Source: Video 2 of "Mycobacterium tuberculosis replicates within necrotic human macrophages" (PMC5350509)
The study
The authors infect primary human macrophages, differentiated from blood monocytes with GM-CSF or M-CSF and either resting or activated with IFN-γ, with Mycobacterium tuberculosis, and ask how host plasma membrane integrity relates to bacterial replication.

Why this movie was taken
Fixed samples gave only snapshots, so infected cells were followed live. These are GM-CSF macrophages infected with M. tuberculosis H37Rv expressing EGFP (green) at an MOI of 1 for 2 h; 24 h after infection the medium was replaced with one containing propidium iodide (red), a dye that stains nuclei of cells whose plasma membrane has become permeable. The grey image is transmitted light. The paper is inconsistent about treatment: the figure legend says resting, the supplement list says IFN-γ activated. Single confocal plane, 63× objective, one panel. The printed clock (h:min:s) runs from 52:40 to 113:00, about 10 min per distinct frame; its zero point is not stated. The scale bar is probably 20 µm, as in the matching figure.

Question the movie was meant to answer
How do the amount of intracellular bacteria and the membrane integrity of the host macrophage change over time, and how are the two related?

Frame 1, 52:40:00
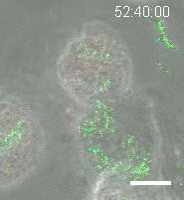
Human macrophages normally engulf bacteria into phagosomes, which mature by acidifying and fusing with lysosomes. In other work, M. tuberculosis stalls that maturation and can damage the phagosome membrane through its ESX-1 secretion system, reaching the cytosol and sometimes killing the host. The plasma membrane separates the macrophage's potassium-rich cytosol from the medium and keeps propidium iodide out; once it is breached, the dye binds nucleic acid and the nucleus lights up. EGFP signal approximates bacterial load, although one confocal plane misses bacteria above or below it. Together, the two reporters can show whether growth precedes membrane failure, follows it, or both.

At this point the macrophages appear intact: none shows a propidium-stained nucleus, and the faint haze over the rounded cells is not nuclear, so it is probably autofluorescence or background. The broad central macrophage already carries several separate EGFP clusters, arranged around a clearer area that may be its nucleus. The rounded neighbour above it holds fewer, dimmer bacteria and extends a thin membrane lobe, either a ruffle or a bleb. Another infected cell lies beside them. A cord-like bacterial aggregate near the central cell has no obvious host outline and may be extracellular. A substantial load is therefore compatible, so far, with a sealed membrane.

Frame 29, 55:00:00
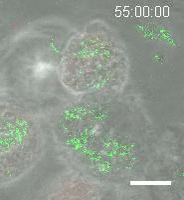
The central macrophage is still alive and actively rearranging its contents. Its bacterial clusters spread into a ring by 53:20, pack together on one side by 54:40, then open out again. Host transport or cytoplasmic flow probably moves them, as M. tuberculosis is non-motile. The clear area they encircled becomes partly covered with EGFP, so calling it the nucleus is now uncertain; it could have been a vacuole or bacteria-free cytoplasm.

EGFP spreads over a wider area in the left-hand macrophage. With a doubling time near a day in other work, growth alone is unlikely to explain this in 2 h 20 min; redistribution or a shift into focus probably contributes.

A large, smooth-edged body appears beside the central macrophage by 54:20 and moves toward the rounded cell, perhaps a migrating macrophage or a membrane balloon. The outlying cord repeatedly changes position, consistent with drifting or being carried by an unseen host.

No propidium-stained nucleus is visible; the lower cell's diffuse signal is not nuclear. The heavily infected macrophages still appear sealed.

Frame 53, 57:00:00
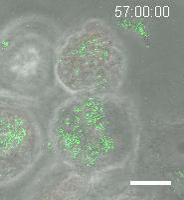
The central macrophage is still remodelling both its shape and its contents, which suggests a working cytoskeleton. Its bacteria form an open crescent along one side from 55:40 to 56:00, then gather from 56:20 into a more compact ring of clumps. By 57:00 the broad, spread cell shows a nearly circular margin, with a bacteria-poor rim on one side. It has probably retracted its edge and rounded up, drawing its cargo inward, perhaps by microtubule motors; a focus shift may sharpen the outline. Rounding can precede death, but motile macrophages also do it reversibly.

The rounded neighbour rearranges its bacteria much less. Its apical lobe has persisted for hours, so a short-lived ruffle or bleb now seems unlikely; a stable protrusion fits better. The outlying cord reorients and leaves and re-enters view, still consistent with drifting.

EGFP shows no clear net gain, and no nucleus stains with propidium iodide: redistribution dominates, behind membranes that still exclude the dye.

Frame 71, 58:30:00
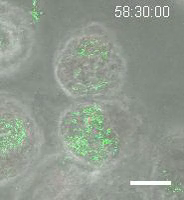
The central macrophage reshapes again, so its rounding was not a one-way step toward death. It keeps a smooth circular margin until about 57:30; from 57:40 its bacteria-poor side blurs, and by 58:00 a faint lobe flanks a compact, bacteria-filled body. The lobe is probably a thin, actin-driven lamella from which organelles and bacteria are excluded, though a bleb or an underlying neighbour could look similar. The bacterial clumps merge across the clear centre, better explained by host-driven packing than by growth over 90 minutes.

The rounded neighbour now shows a bacterial band along its lower margin by 58:20, probably moved there or brought into focus. The large out-of-focus body beside it shifts away between 57:40 and 58:00, and faint EGFP later appears inside; both suggest a whole, loosely attached cell.

A small propidium-channel spot recurs among the central cell's bacteria, perhaps damaged bacteria or autofluorescent material. No nucleus stains, so plasma membranes still appear sealed.

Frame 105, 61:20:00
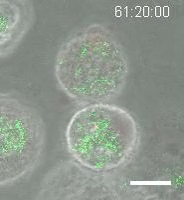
The central macrophage rounds up again, this time drawing its bacteria-poor flank into one continuous contour. The blurred flank gains an edge by 60:00, and by 61:20 a bright, nearly circular margin surrounds the whole cell. Cortical actomyosin contraction and weaker adhesion probably drive this; the overall width shrinks slightly, arguing against osmotic swelling. Local focus contributes to the brightness, but the neighbour's margin changes much less.

The flank remains smooth and free of bacteria inside the rounded cell, so a thin lamella now seems unlikely. It may be the nucleus, pushed aside by bacterial masses, or organelle-poor cytoplasm.

The bacterial masses keep much the same arrangement until 60:50, then the upper one thins, probably through displacement or focus, so no net growth is evident.

Faint propidium-channel haze lies in this flank and beneath the neighbour's protrusion. It is far from clear nuclear staining, so neither cell shows convincing membrane failure, although slight leakage cannot be excluded.

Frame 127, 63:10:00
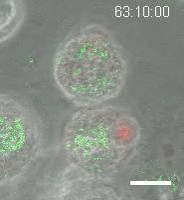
The central macrophage loses its plasma membrane barrier and dies in a lytic, necrotic way. From 61:40 to 62:10 a smooth, taut membrane balloons off a granular core and widens the cell by about a third, to roughly 45 µm, probably because ion control fails and water follows. The balloon's edge thins, and by 62:20 it is gone, leaving a granular, weak-edged body near the original width, as expected if the membrane ruptured and released pressure and soluble cytoplasm. At that same moment propidium spreads as a faint haze through the whole body, probably on cytoplasmic RNA, and begins to stain one compact nucleus, which is distinct by 63:10. Swelling without fragmentation argues against classical apoptosis, but cannot separate pyroptosis from other necrosis.

The stained nucleus lies in the former bacteria-poor flank, supporting that identification. The smooth rounding at 61:20, which I attributed to contraction, may instead have been an early stage of this failure.

Heavy bacterial load therefore preceded rupture here. In-plane EGFP area falls by about 60% between 61:00 and 62:10, then begins to return, so the bacteria were probably lifted or spread out of the plane rather than destroyed. They keep their reporter inside the corpse, though this does not prove viability. Neighbouring macrophages show no comparable nuclear staining.

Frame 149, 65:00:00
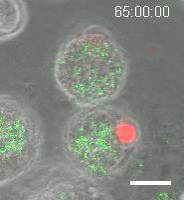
The dead macrophage's nucleus keeps gaining propidium signal until it glows uniformly, as expected if the membrane breach has not resealed. The stained profile widens from about 6 µm at 63:10 to 11 µm by 65:00 and looks close to display saturation from 64:20. Dye should cross an open rupture within minutes, so restricted entry, or chromatin gradually exposing more binding sites, could stretch the rise. However, the corpse's in-plane EGFP grows by half or more over the same two hours and the upper neighbour's by about a third, far too fast for replication. A drift back into focus therefore explains much of both changes. The nucleus stays a single round body without fragmenting, which still fits necrosis better than classical apoptosis.

The corpse remains a granular ghost, and its bacterial masses now largely hold their arrangement. That supports the idea that the living host drove the earlier reshuffling.

The upper neighbour's haze beneath its protrusion strengthens in step, without becoming a compact stained nucleus, so this too is probably partly focal. The visible part of the left-hand macrophage shows no stained nucleus.

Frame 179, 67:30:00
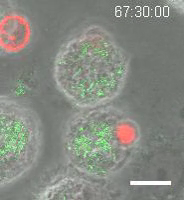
The dead macrophage's breach probably stays open, and its nucleus remains one bright, propidium-stained body without fragmenting. Its EGFP masses keep nearly the same layout, as expected if they are now trapped in an inert corpse. They show neither clear growth nor loss of the reporter in 2.5 hours.

A second cell, beyond the upper neighbour, becomes permeable between 67:10 and 67:30. A large rounded cell without dye persists there to 67:10, its margin first bulging to a point and then rounding again. At 67:20 a mottled, stained body about 11 µm wide lies at the same spot, with a faint propidium haze around it, and by 67:30 this is a ring about 16 µm wide with inner clumps. The abrupt change in place suggests that the resident cell lost its membrane barrier, though a drifting corpse could have replaced it. Chromatin pressed against the envelope of a swollen nucleus would produce such a ring. No EGFP lies within it, but bacteria would sit in the cytoplasm, and a rounded cell at this place carried EGFP until about 61:30, so infection of this cell is possible.

Separate EGFP aggregates appear and vanish around the cells, probably drifting free. The infected upper and left-hand macrophages still lack visible stained nuclei.

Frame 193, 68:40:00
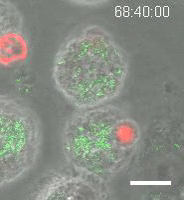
The second dead cell now looks like a collapsed macrophage with its nucleus at one edge, much like the central corpse. From 67:40 a pale, granular, weak-edged body comes into view against the far side of the propidium-stained ring, where the rounded cell without dye had been. The simplest reading is that this cell ruptured and shrank to a ghost, leaving the ring as its nucleus. A living neighbour pressing on a loose corpse would look similar, but no engulfment is seen.

The ring shifts toward the left-hand macrophage until about 68:00, then nearly stops. Its lower side flattens and dents by 68:20, and its height falls from roughly 19 to 16 µm, as a swollen nucleus might do when it settles and compacts. It could still be the shell of a whole dead cell.

The central corpse stays permeable, with its nucleus unfragmented and its EGFP masses almost fixed. The infected upper macrophage and the visible part of the left-hand one show no stained nuclei, and their bacterial loads show no clear rise over 70 minutes. Nuclei outside the focal plane would be missed, so this is only weak evidence that they remain sealed.

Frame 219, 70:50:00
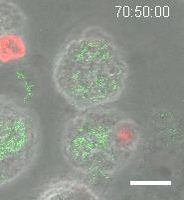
The dead central macrophage's nucleus loses propidium signal, most likely because it is leaving the focal plane rather than because its chromatin is breaking down. Resealing would not remove dye already bound to DNA. Staining stays near saturation to 69:00, then falls unevenly, with a brief partial recovery at 69:40, leaving a dim core about 6 to 7 µm wide. The corpse's in-plane EGFP falls by roughly a fifth over the same period, and the propidium haze beneath the upper macrophage's protrusion fades too, as expected from an axial shift. Nucleases digesting exposed DNA (karyolysis) or bleaching could contribute, but neither would dim all three together. The transmitted-light rim around the nucleus barely changes, so the compartment has not collapsed.

The second corpse does the opposite: its ring thickens and largely fills with propidium by 70:50, with little change in area. Dye is therefore not running out generally; the filling could mean compaction, further binding or a different optical slice.

The corpse's EGFP masses persist in place. An EGFP-positive cord outside the left-hand macrophage becomes clearer, too fast for growth alone. Neither infected neighbour shows a stained nucleus.

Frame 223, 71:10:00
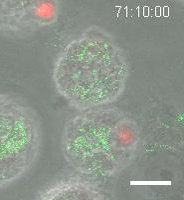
The second dead cell's propidium-stained body now looks more like a nucleus than the shell of a whole corpse. It rounds into a nearly uniform disc about 12 to 13 µm wide by 71:00. By 71:10 a softer, 9 µm body sits about 20 µm away, inside the margin of a large granular cell resembling the central ghost, with faint EGFP speckle in its body at 71:00. If it is the same body, nucleus and granular cell belong together and have rolled or drifted as one infected corpse. A living macrophage that has taken up the nucleus, or a different corpse arriving, would look similar.

The bacterial cord travels the same way, touching the upper macrophage's margin at 71:00 and leaving faint EGFP there by 71:10. Shared flow or a sticky tether probably carries both; uptake is not evident.

The central corpse's nucleus stays dim without recovering, while its EGFP masses hardly move. The infected upper and left-hand macrophages still show no stained nuclei.

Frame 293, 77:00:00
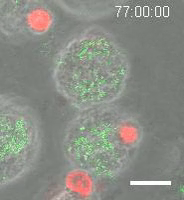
A third macrophage, the lower cell, ruptures and dies. Its diffuse propidium haze rises from about 71:00, suggesting a slow leak or growing autofluorescence while its ruffled outline is still moving. At 76:20 it turns smooth and domed, at 76:30 a taut membrane lifts away from a granular core, and by 76:40 that edge is fading. Dye then appears as a ring inside the same rounded compartment at 76:50 and nearly fills it, about 14 µm wide, by 77:00, while faint stained material spreads beside the cell. This repeats the central cell's swelling and rupture, but strong nuclear staining takes only some 20 minutes. Little EGFP is visible in this cell, so heavy load is not shown as its cause.

The central corpse's nucleus regains strong staining from 73:00 and is compact and about 9 to 10 µm wide at 77:00. Digested DNA could not recover, so its earlier dimming was focal. The second corpse's nucleus is bright at 74:40, almost unstained from 75:00 to 75:50 and bright again, about 13 µm wide, from 76:00, so it too moves through the plane.

Nearly 15 hours after rupture, the central corpse's bacterial masses keep their EGFP and layout. The upper macrophage and visible left-hand macrophage show no stained nuclei.

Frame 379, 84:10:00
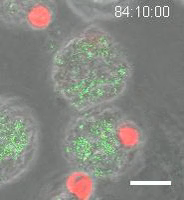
The lower cell is now a settled corpse. Its ring-like stain fills within about ten minutes into a nearly uniform, tapered nucleus that stays anchored to the granular remnant for seven hours, and the remnant's texture stops changing. Dye had evidently reached all its chromatin far faster than it seemed to in the central cell. The second corpse's nucleus also stays bright and unfragmented, with some EGFP now visible in the granular body beside it, so that dead cell was probably infected too.

The upper macrophage's state is unclear. The propidium haze beneath its protrusion strengthens modestly by 84:10, but it was stronger still near 65:00 and faded when the plane shifted, so this is not progressive leakage. It forms no compact nucleus. The cell's bacteria hold much the same layout for seven hours, and its granular interior is almost as still as the central corpse's. A quiet living cell or a corpse with its nucleus out of plane would both fit, so my earlier inference that it survived a heavy load is less secure.

The central corpse's EGFP clumps look slightly denser, but its stained nucleus widens too, so focus is as likely as growth. The left-hand macrophage remains heavily infected without visible nuclear staining.

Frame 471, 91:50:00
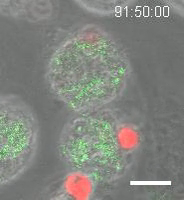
The bacteria in the dead central macrophage show more EGFP, but growth cannot be separated from focus. EGFP area in the plane rises by roughly 15 to 20% to a peak near 90:00, with the right-hand mass lengthening past the stained nucleus and gaps filling between clumps. Nothing in an inert corpse should transport them, and a gain of this size would suit slow replication; in other work, M. tuberculosis in dead human macrophages doubled in about 21 to 25 hours [PMC5319838]. However, the corpse's nuclear profile also widens, from about 10.5 to 12 µm near 89:10, and the upper macrophage's EGFP rises as well, so a shift in plane explains part of it.

The second corpse's nucleus shrinks to a small core by 85:20, widens again at 86:00, then dwindles and is unstained by 88:30, leaving a faint round outline. EGFP in its granular body disappears too, so movement out of the focal plane fits better than late DNA digestion.

The upper macrophage's propidium haze gathers into a denser patch beneath its protrusion, but again in step with the widening nucleus next door. Its bacterial layout stays nearly fixed, so its membrane state remains open. The left-hand macrophage still shows no stained nucleus despite its dense load.

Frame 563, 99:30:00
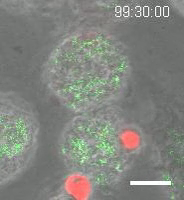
The dead central macrophage acts as a stable scaffold holding bacteria, and no sustained growth is seen there. Its right-hand EGFP mass breaks into denser clumps and rejoins from one time point to the next, and total EGFP area falls by about a seventh from its level at 91:50, so the earlier gain was not kept. The nuclear profile narrows at first as well, which points to the focal plane rather than to bacterial loss. Slow replication remains possible, since eight hours is well under one doubling. The nucleus stays stained and unfragmented, as does the one against the lower cell.

The upper macrophage's protrusion flattens by about 95:40, around when a large, smooth cell moves against it, so contact may have compressed it. Its propidium haze thins into a crescent along the margin rather than becoming a nucleus, which weakens, without excluding, the case for a dead cell with an off-plane nucleus.

Bacterial patches spread along the corpse's far side, mostly after 98:20, too fast for growth; loose aggregates or an infected cell have probably moved in. The heavily loaded left-hand macrophage still shows no stained nucleus.

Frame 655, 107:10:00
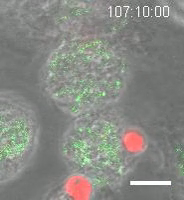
The dead central macrophage's bacterial masses look broader and more continuous, but the total barely changes, so this is not good evidence for replication. From about 102:00 the right-hand EGFP mass fills gaps between clumps, yet EGFP area in the corpse rises by less than a tenth and its summed signal stays level. Over the same time the stained nuclear profile widens from about 10 to 12 µm, so a small axial shift or loosening of clumps explains the change at least as well as slow growth.

The corpse's nucleus moves outward by 1 to 2 µm, mostly before 103:20, and then holds there, compact and still stained. Expanding bacteria may be pushing it, but a settling corpse would do the same.

The upper macrophage's EGFP holds steady until about 106:00 and then thins. Its haze stays a thin cap without a stained nucleus, leaving its membrane state unresolved. The left-hand macrophage's bacteria shift from an open crescent toward a fuller patch with no gain in area, again without nuclear staining. EGFP patches appear beyond the upper cell by about 105:00, inside a granular, moving mass, too abruptly for local growth; an infected cell has probably moved in.

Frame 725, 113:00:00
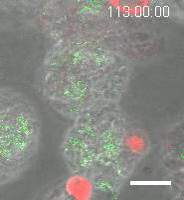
A fourth macrophage, pressed against the upper cell and apparently holding the dense EGFP patch there, loses its membrane barrier at about 110:00. Its granular texture keeps changing until 109:40, a smooth rounded bulge appears at 109:50 to 110:00, and at 110:10 faint propidium haze fills the cell body while a stained ring, probably its nucleus, brightens until about 111:00. Its texture then stops moving. This repeats the swelling and staining of the central and lower cells, here with bacteria visible beforehand.

The upper macrophage's bacteria regroup after 111:00 into compact clumps, leaving one flank granular and bacteria-poor by 113:00, and its in-plane EGFP roughly halves. The central corpse changes at the same time: its EGFP splits into separate clumps and declines by about a fifth, and its nucleus shrinks and blurs to about 8 µm after 111:00. Tilting or an axial shift, perhaps triggered by the dying neighbour, fits these joint changes better than live transport, DNA digestion or bacterial loss. The upper cell's membrane state stays unresolved.

Overall, heavy load preceded rupture in the central cell, and its bacteria kept EGFP for about 50 hours afterward. Growth after death remains unproven here, and the visible left-hand macrophage still shows no stained nucleus despite its load.

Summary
Macrophages hold engulfed *M. tuberculosis* inside a sealed plasma membrane, which depends on ion pumping and an intact cortex. From 52:40 the heavily infected central macrophage repeatedly reshapes and regroups its bacteria, with no propidium-stained nucleus. It rounds up by 61:20, balloons by about a third from 61:40 to 62:10, then collapses into a granular body. Its nucleus stains faintly at 62:20 and strongly by 64:20, marking lytic, necrotic death. The nucleus then stays compact and unfragmented, dimming only when the focal plane shifts. The bacteria remain EGFP-positive in the corpse for about 50 hours. Their in-plane EGFP rises by nearly half between 72:00 and 90:00, partly with focus, but the gain is not kept.

Other macrophages become permeable too. A rounded, probably infected cell beyond the upper one stains at 67:20. The lower cell swells at 76:20 to 76:30 and its nucleus stains by 77:00. A cell beside the upper one, apparently infected, bulges and stains at 110:00 to 110:10. The left-hand macrophage's visible EGFP widens until about 58:00 and then stays level, without a stained nucleus in view. The upper macrophage's membrane state remains uncertain.

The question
The movie answers this partly. The timing is clear for one cell: a substantial bacterial load precedes membrane failure (52:40, 61:20), and the bacteria keep their EGFP afterward (68:40, 84:10, 113:00). The effect of rupture on replication is not resolved. In other work, doubling took about 21 to 25 hours in dead human macrophages and over 100 hours in live ones [PMC5319838], which would allow four- to fivefold growth in 50 hours; the corpse's EGFP area shows no such rise. One plane, focus drift and bacterial loss could hide growth, and EGFP does not prove viability. The upper and left-hand macrophages cannot safely be counted as heavily infected survivors, because their nuclei may lie outside the plane or field. The lower cell died with little visible EGFP, so bacterial load is not proven as the cause of every death.

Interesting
1. Three macrophages follow the same order: a smooth membrane swells, its contour fades, and propidium enters while internal movement stops. Ion control may fail before large tears open. Strong nuclear staining takes about 20 minutes in the lower cell but two hours in the central one, where recovery of focus probably stretches the rise. I am confident of the order, but not of the mechanism. Calcium and volume imaging, osmoprotectants, and blocking gasdermin D, MLKL or NINJ1 would test it.

2. Large-scale bacterial reshuffling largely stops once the central host dies, suggesting that living macrophages move these clusters by cytoskeletal transport or flow. The upper and left-hand macrophages are nearly as still as the corpse for most of the movie. Loss of internal movement has been used to time macrophage death [PMC5319838], so they may be dead with nuclei out of view, but the lower cell was also quiet for hours before it ruptured. Volumetric imaging, with microtubule or actin inhibitors, would separate these; electron microscopy would show whether the bacteria are in phagosomes or cytosol.

3. The infected corpse persists for about 50 hours beside other macrophages without visible engulfment. Its neighbours may be dead or impaired, or the corpse may lack adequate "eat-me" signals; it could serve as a bacterial reservoir. Persistence is clear, but the reason is speculative. Adding fresh labelled macrophages, staining phosphatidylserine, and plating recovered bacteria would test clearance and viability.

